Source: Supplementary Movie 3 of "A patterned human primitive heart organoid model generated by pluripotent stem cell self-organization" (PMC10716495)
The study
The authors grow self-organizing heart organoids from human pluripotent stem cells, directing embryoid bodies to the cardiac lineage with timed Wnt pathway modulation, and from day 20 to day 30 compare four culture media: control, MM, EMM1 and EMM2/1.

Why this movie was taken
It is one of four matching recordings, one per medium, of a representative living organoid at day 30. This one was in EMM1: RPMI/B27 with glucose lowered to 4 mM, plus fatty acids, L-carnitine, T3 hormone and ascorbic acid. The line is not named for this movie; the paper's default is the human iPSC line L1. Single panel, transmitted brightfield, 10X magnification, no stain or fluorescent marker; thick material looks dark because it blocks light. The large dark body is taken to be the organoid; the smaller dark clumps and the pale outlined object around it are not identified. Black scale bar 200 µm. No clock is printed, and the frame interval and total duration are not stated.

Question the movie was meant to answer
Does the organoid show any movement during the recording, and if so, where and with what pattern over time?

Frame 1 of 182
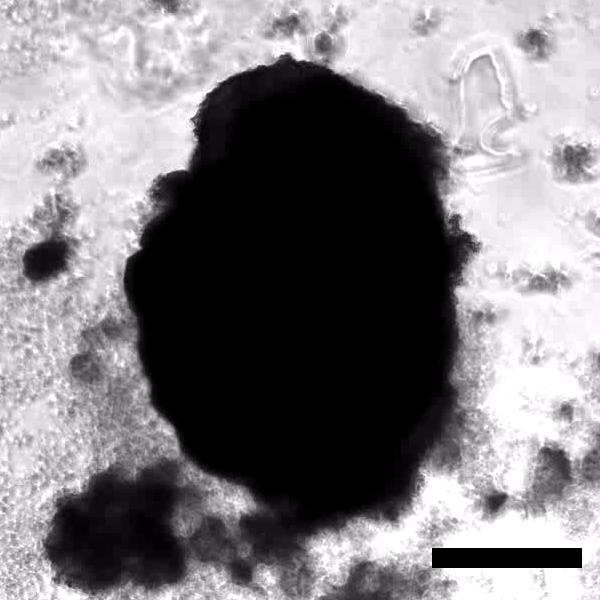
A day-30 human heart organoid is a self-organized tissue of cardiomyocytes together with other lineages; in related protocols these include epicardial, stromal and endothelial cells, though nothing here labels them. In such tissue, pacemaker-like cells depolarize spontaneously, gap junctions pass the action potential between cardiomyocytes, and calcium entry triggers further release from the sarcoplasmic reticulum, so sarcomeres shorten almost together and relax as calcium is pumped back. EMM1 pushes these cells away from fetal-like glycolysis: less glucose, fatty acids with the carnitine needed to carry them into mitochondria, and T3, which in other cardiomyocyte work promotes maturation of calcium handling and contractile proteins. The recording asks whether this organoid moves, where and in what rhythm.

For now the organoid is a compact ovoid, roughly 430 by 620 µm, so thick that it blocks nearly all light and hides any chambers or inner muscle. Only its margin can report contraction, as the wall and its small attached buds are pulled inward and released. The surrounding clumps may be shed cells or debris; they could be tugged passively if attached, or serve as fixed references if not. A single frame cannot tell a resting organoid from one caught mid-beat, so contractile state remains open.

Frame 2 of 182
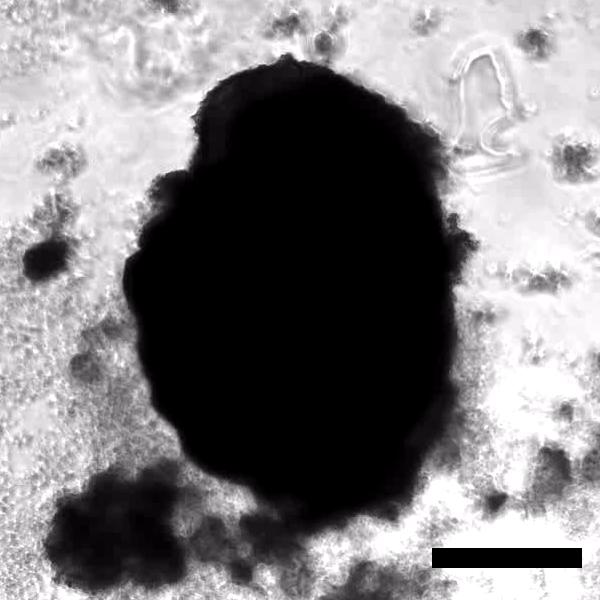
The organoid has probably begun to move under its own contractile force. Between these two frames its right flank and shoulder draw inward by about 1 to 1.5 µm, and the small attached bud moves about 2.5 µm, inward and toward the organoid's upper end. The free clumps and the outlined object beside it hold still to within about 0.1 µm, so drift of the dish or stage is unlikely, and the bud appears to travel with the wall it sits on.

The rest of the margin moves too, but not inward. The left lobe shifts outward by about 1.4 µm, and the lower end slides nearly 2 µm toward the right, so that the lower right edge bulges out while the flank above it is pulled in. That is not an even squeeze. It fits muscle shortening in one part of the tissue, or hidden deep inside, which deforms and slightly turns the whole body; the opaque core conceals where. Shortening after calcium release is the likely cause, but one small step cannot establish a beat. A return to the starting outline, then repetition, would distinguish rhythmic contraction from a single passive shift.

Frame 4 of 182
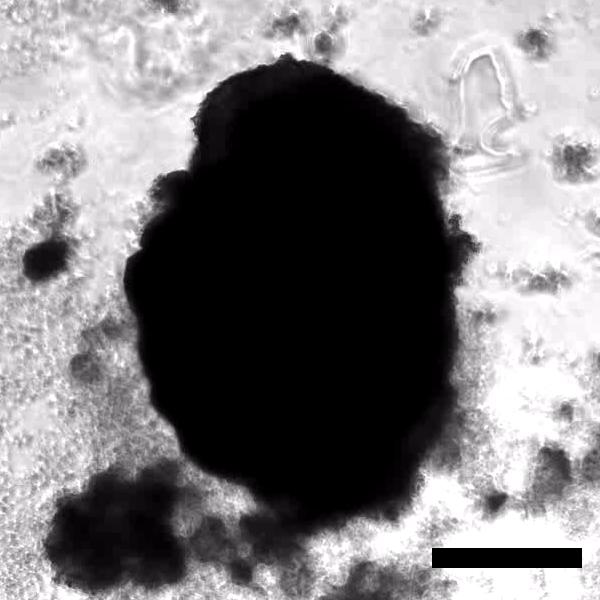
The organoid is now probably relaxed, its muscle having lengthened again as calcium is pumped back into the sarcoplasmic reticulum and out of the cells. The right flank and its attached bud return fully to their starting positions, the bud by about 2.6 µm, while the neighbouring clumps and outlined object stay put. The whole return is already complete in the first frame of the interval, and nothing moves in the second. Such a prompt and complete reversal argues against a single passive slide and favours a contraction followed by elastic recoil.

The other parts reverse as well: the left lobe comes back inward by about 1.3 µm, and the lower right edge, which had bulged outward during the stroke, draws in again. So the deformation of the whole body is released together. The visible edge shows that force is released, but not where the active cardiomyocytes lie. Release within a single frame also means that its speed cannot be read here. One out-and-back excursion fits a beat; rhythm still needs a second one.

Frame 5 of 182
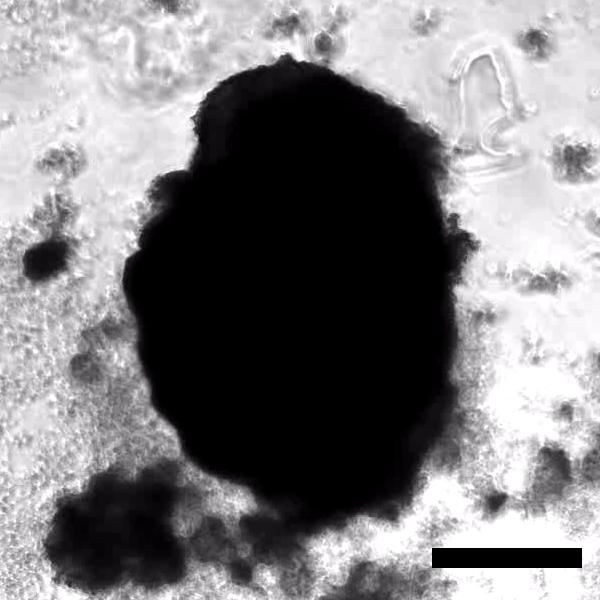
The organoid has probably started a second contraction. Its right shoulder draws inward by about 2 µm and the attached bud by about 2.5 µm, in the same directions as in the first stroke, and the upper edge is pulled down by up to a micrometre. The neighbouring clumps and outlined object stay fixed, so the force comes from the tissue rather than from stage drift. The organoid had been completely still just before this stroke, so it is not an elastic rebound from the first one. In, out, still and in again is what would be expected if pacemaker-like cardiomyocytes have fired again and calcium has re-engaged the sarcomeres.

The left lobe again moves outward by about 1 µm and the lower right edge bulges out as before, so the organoid narrows by only about a micrometre. It mostly deforms and shifts sideways, which suits off-centre or unevenly anchored muscle pulling on a stiff mass better than uniform squeezing, though the opaque core hides where shortening occurs. Regular rhythm still needs further cycles; without a frame interval, no rate can be given.

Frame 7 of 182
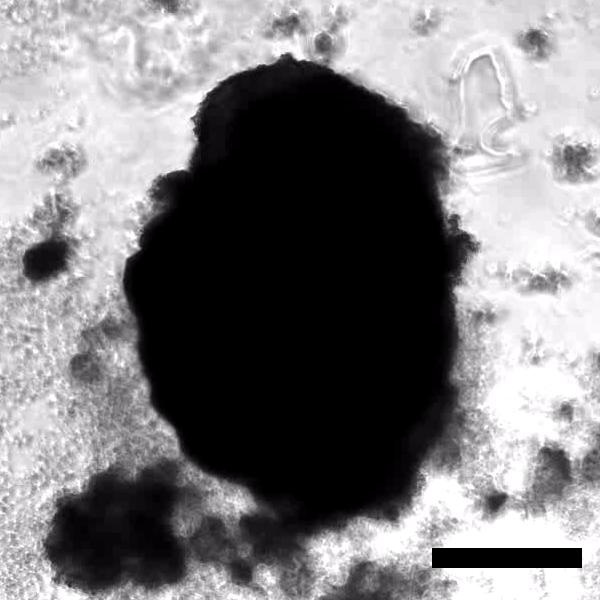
The second contraction is passing through the organoid in sequence, and by the end of the interval all of it is probably relaxing. In the first frame the upper end has already let go: the right shoulder moves back outward by about 1.4 µm, and the upper edge springs slightly beyond its resting line. In that same frame the bud is still being drawn further inward, to about 2.7 µm, while the left lobe stays pushed out and the lower right edge bulges more. Only in the second frame do the bud, left lobe and lower end start back, and the bud is still more than 1 µm from rest.

So the upper end leads and the middle and lower body follow by roughly one frame. Activation may spread downward, the muscle in the two regions may contract for different times, or the lower tissue may simply be dragged along later; the outline cannot separate these. The unidentified clumps stay still throughout.

This release is much slower than the first, which finished within a single frame. The same muscle is unlikely to relax so differently, so frames are probably missing after the first stroke, and the three-frame spacing of the two strokes should not be taken as the beat period.

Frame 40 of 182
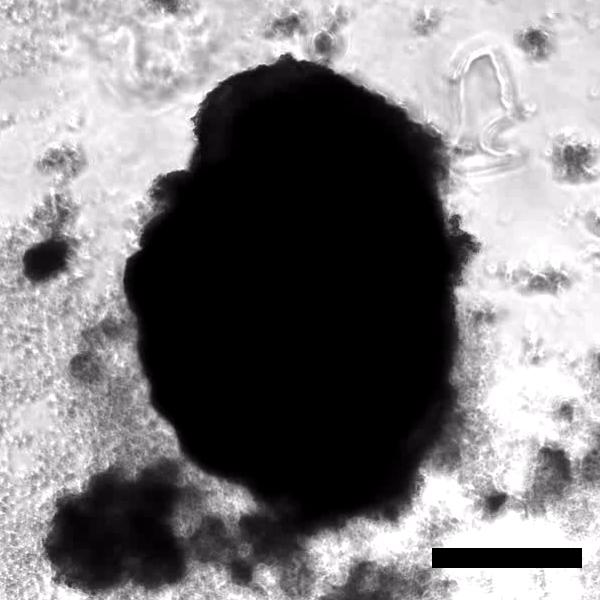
The organoid has been beating throughout this interval, completing five further contractions and returning to rest after each. In every beat the bud is drawn in by about 2.5 to 3 µm and comes back, while the surrounding clumps stay fixed. It reaches its inward limit within one or two frames and takes about three to settle back, as expected if calcium triggers shortening quickly and is then cleared more slowly while the tissue recoils. Beats begin about six frames apart, so a pacemaker-like source is probably firing steadily.

Each beat repeats the same sequence. The upper edge and right shoulder pull in first by 1 to 2 µm; about a frame later the bud and right flank reach their inward limit, the left lobe is pushed out by about a micrometre, and the lower end slides about 2 µm toward the right. The organoid is at rest again now, just before the next beat. Its outline matches the earlier resting outline to within a few tenths of a micrometre, so each deformation is elastically reversed, without creep, lasting shortening or detachment.

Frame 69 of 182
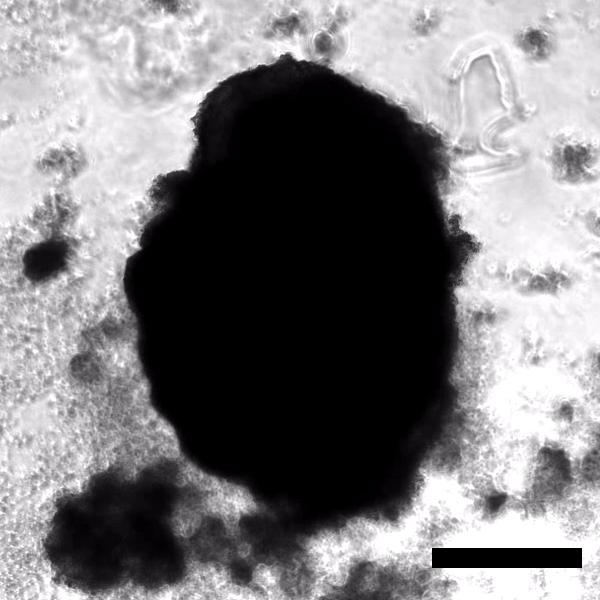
The organoid makes five more beats over this interval with no sign that repeated loading is deforming it. In each one the bud is pulled in by about 2.3 to 2.9 µm, the left lobe moves out and the upper end leads, as before. Now, between beats, the shoulder, right-flank bud and left lobe sit where they did earlier to within a few tenths of a micrometre, and the surrounding clumps have not been displaced.

Most beats start about 6.1 frames apart and two about 5.3. Such a step of nearly one whole frame suggests that single frames were lost from the recording rather than that the pacemaker hesitated; in one beat the outline indeed skips a stage of its usual sequence. The firing interval is therefore probably steadier than the frame count makes it look. Because the tissue relaxes fully every time, its cardiomyocytes probably have enough ATP for cross-bridge cycling and for pumping calcium back after each beat. Whether EMM1's fatty acids supply that energy cannot be judged from the outline.

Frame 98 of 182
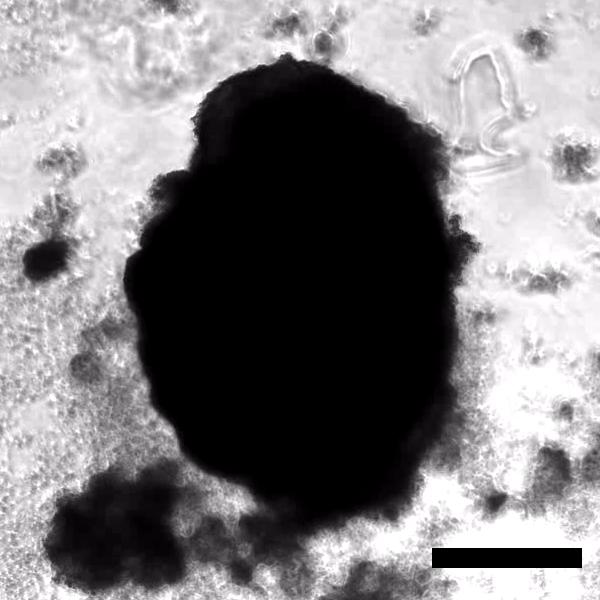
The organoid keeps beating, with five contractions in this interval and no loss of strength. The bud is drawn in by about 2.3 to 2.9 µm in each, the same range as before, so there is no visible fatigue, and the apparent differences between beats depend mostly on which moment of the stroke a frame happens to catch. In some beats the first moving frame shows only the shoulder and upper edge pulled in, with the left lobe still at rest; the lobe and lower end follow in the next frame. The upper end therefore still leads.

The organoid is between beats now. Its shoulder, bud and left lobe have returned to the same places within a few tenths of a micrometre, and the surrounding clumps have not been moved. The tissue has not crept, tightened into contracture or pulled loose, so its matrix and cell junctions probably restore the resting shape after every load the muscle applies.

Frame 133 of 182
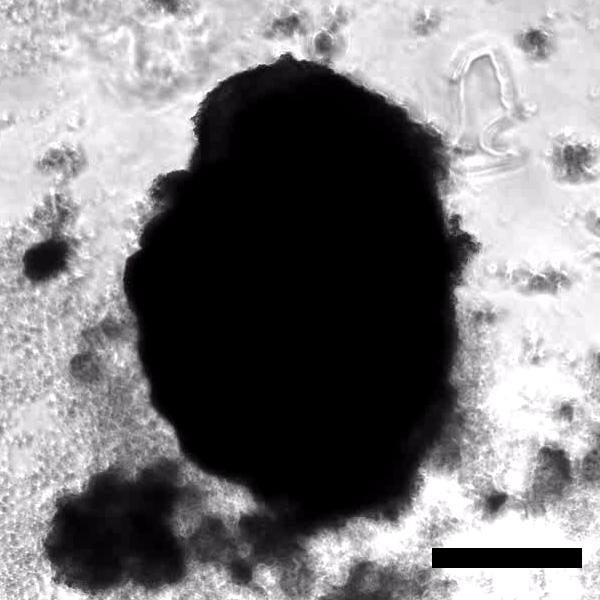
The organoid beats six times in this interval, with no pause and no extra stroke between beats. The shoulder and upper edge draw in, then the bud by about 2.2 to 2.9 µm while the left lobe moves out, and all of them return. Beat starts are again either about 6.2 or about 5.2 to 5.4 frames apart, a difference of one frame, which fits a nearly constant firing interval with an occasional lost frame. A single dominant pacemaker region driving well-coupled cardiomyocytes could produce this, though nothing here shows where it lies.

In its present resting state the organoid shows no lasting change. Its right shoulder, bud and left lobe lie within a few tenths of a micrometre of their earlier positions, and the neighbouring clumps are undisturbed. Steady full relaxation makes contracture or failing calcium clearance unlikely, but calcium imaging would be needed to show the cellular signal itself.

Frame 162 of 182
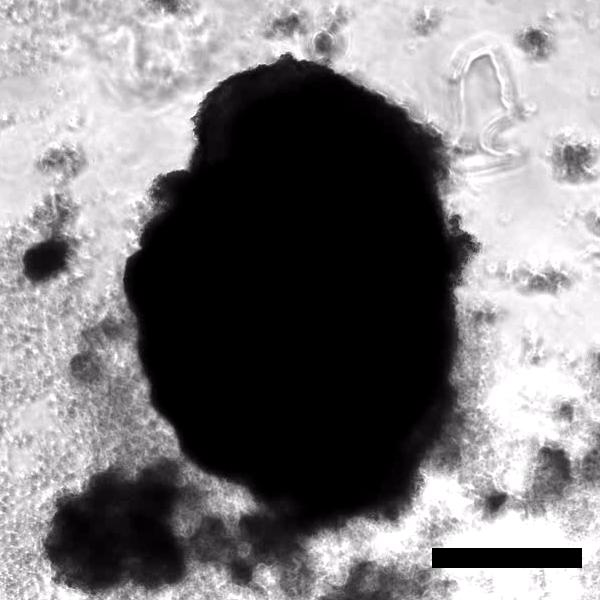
The organoid makes five further beats of the same size, drawing the bud in by about 2.5 to 2.8 µm each time. After each stroke the wall is back within a few tenths of a micrometre of rest about three frames past the peak and then lies still for roughly the last two to three frames of the cycle. The tissue thus has a true resting phase, in which calcium has probably been cleared and the muscle is fully lengthened before the next firing.

The organoid is in that resting phase now. Its right shoulder, bud and left lobe hold their earlier positions to within a few tenths of a micrometre, and the neighbouring clumps are undisturbed, so the tissue has not visibly compacted, spread or come loose. The stroke remains small beside a body more than 400 µm wide, which may mean weak or patchy muscle, or strong muscle restrained by stiff tissue around it; the outline measures displacement and not force.

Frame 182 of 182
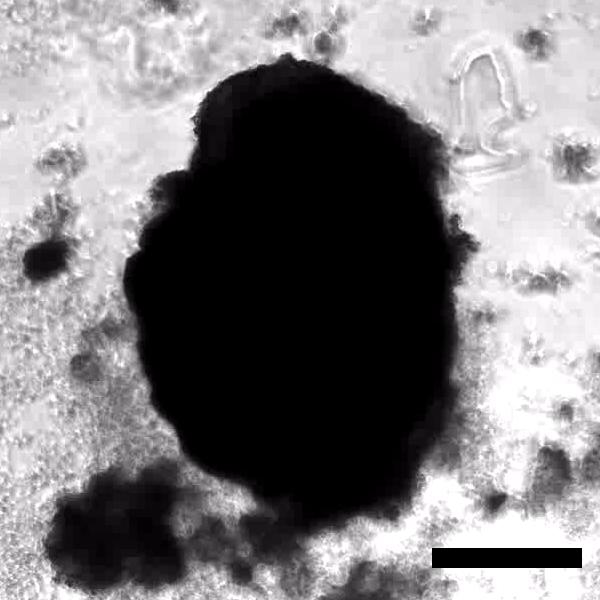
The organoid ends the recording still beating. It contracts four more times in this interval, and the last stroke peaks one frame before the end: the shoulder draws in by about 1.7 µm, the bud moves about 2.7 µm inward and toward the upper end, and the left lobe is pushed out by about a micrometre. In the final frame the muscle is relaxing. The shoulder is already back at rest, while the bud and lower end are still about 1 µm displaced, in the same order as in earlier beats. The neighbouring clumps stay put.

This last beat is as large as the first, so the muscle has neither visibly tired nor strengthened, and the resting outline has changed by no more than a few tenths of a micrometre since the start. Pacemaker-like cardiomyocytes probably drive the rhythm, but the thick mass hides where they are and how much of the tissue is contracting. Nor can this outline show how EMM1 affected maturation or metabolism.

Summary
This day-30 organoid beats through the whole recording. Known cardiac physiology suggests how: pacemaker-like cardiomyocytes depolarize, gap junctions spread the signal, calcium release shortens the sarcomeres, and calcium reuptake lets the tissue recoil. Related heart organoids beat regularly from day 10 for at least eight weeks (PMC8390749). Here 32 contractions peak between frames 2 and 181. In each, the bud on the right flank is drawn 2 to 3 µm inward and toward the upper end, reaching its limit within one or two frames and settling back over about three, while the neighbouring clumps stay still to within about 0.2 µm. Stroke size shows no trend, relaxation is complete each time, and the resting outline changes by no more than a few tenths of a micrometre.

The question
Yes, the organoid moves, and the movie answers this clearly for timing and for its margin. Motion occurs around most of the edge, strongest at the upper edge, right shoulder, bud and lower right edge. The right flank goes in while the left lobe and lower right edge go out, so the projected area shrinks by less than about half a percent. The rhythm is steady, with no slowing, pause or stop. The opaque core hides where muscle shortens, and without a frame interval no rate per minute follows. The control and EMM2/1 organoids in the matching recordings also beat rhythmically, so beating itself is not an effect of EMM1, and rates cannot be compared across the clips.

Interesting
First, the rhythm is steadier than it looks. After the first pair, beat starts are about 6.2 frames apart in 20 intervals and about 5.2 in 10, with nothing between. A constant rhythm sampled in whole frames would not do this; single lost frames would, and some beats visibly skip a stage of their sequence. Allowing for these, the interval is about 6.2 frames and varies by only about 1%. One dominant pacemaker region could explain it. I am confident of the regularity but unsure of its source; faster imaging with voltage or calcium dye could map where each beat starts.

Second, the first interval, about three frames, is probably not a premature beat. The first relaxation finishes in one frame when every other takes about three, so roughly three frames seem to be missing there. The original timestamped file would settle it.

Third, each beat has an order. The upper edge and right shoulder pull in first and let go first; the bud, left lobe and lower end peak about a frame later. Activation spreading downward, regional differences in contraction time, or passive dragging of the lower tissue could all do this. The body also turns slightly, by about 0.2 degrees, but most of the motion is uneven deformation rather than rocking as one piece. My confidence is high in the order and low in the cause. Fast calcium imaging alongside motion tracking, then cardiac troponin staining of sections, would separate them.

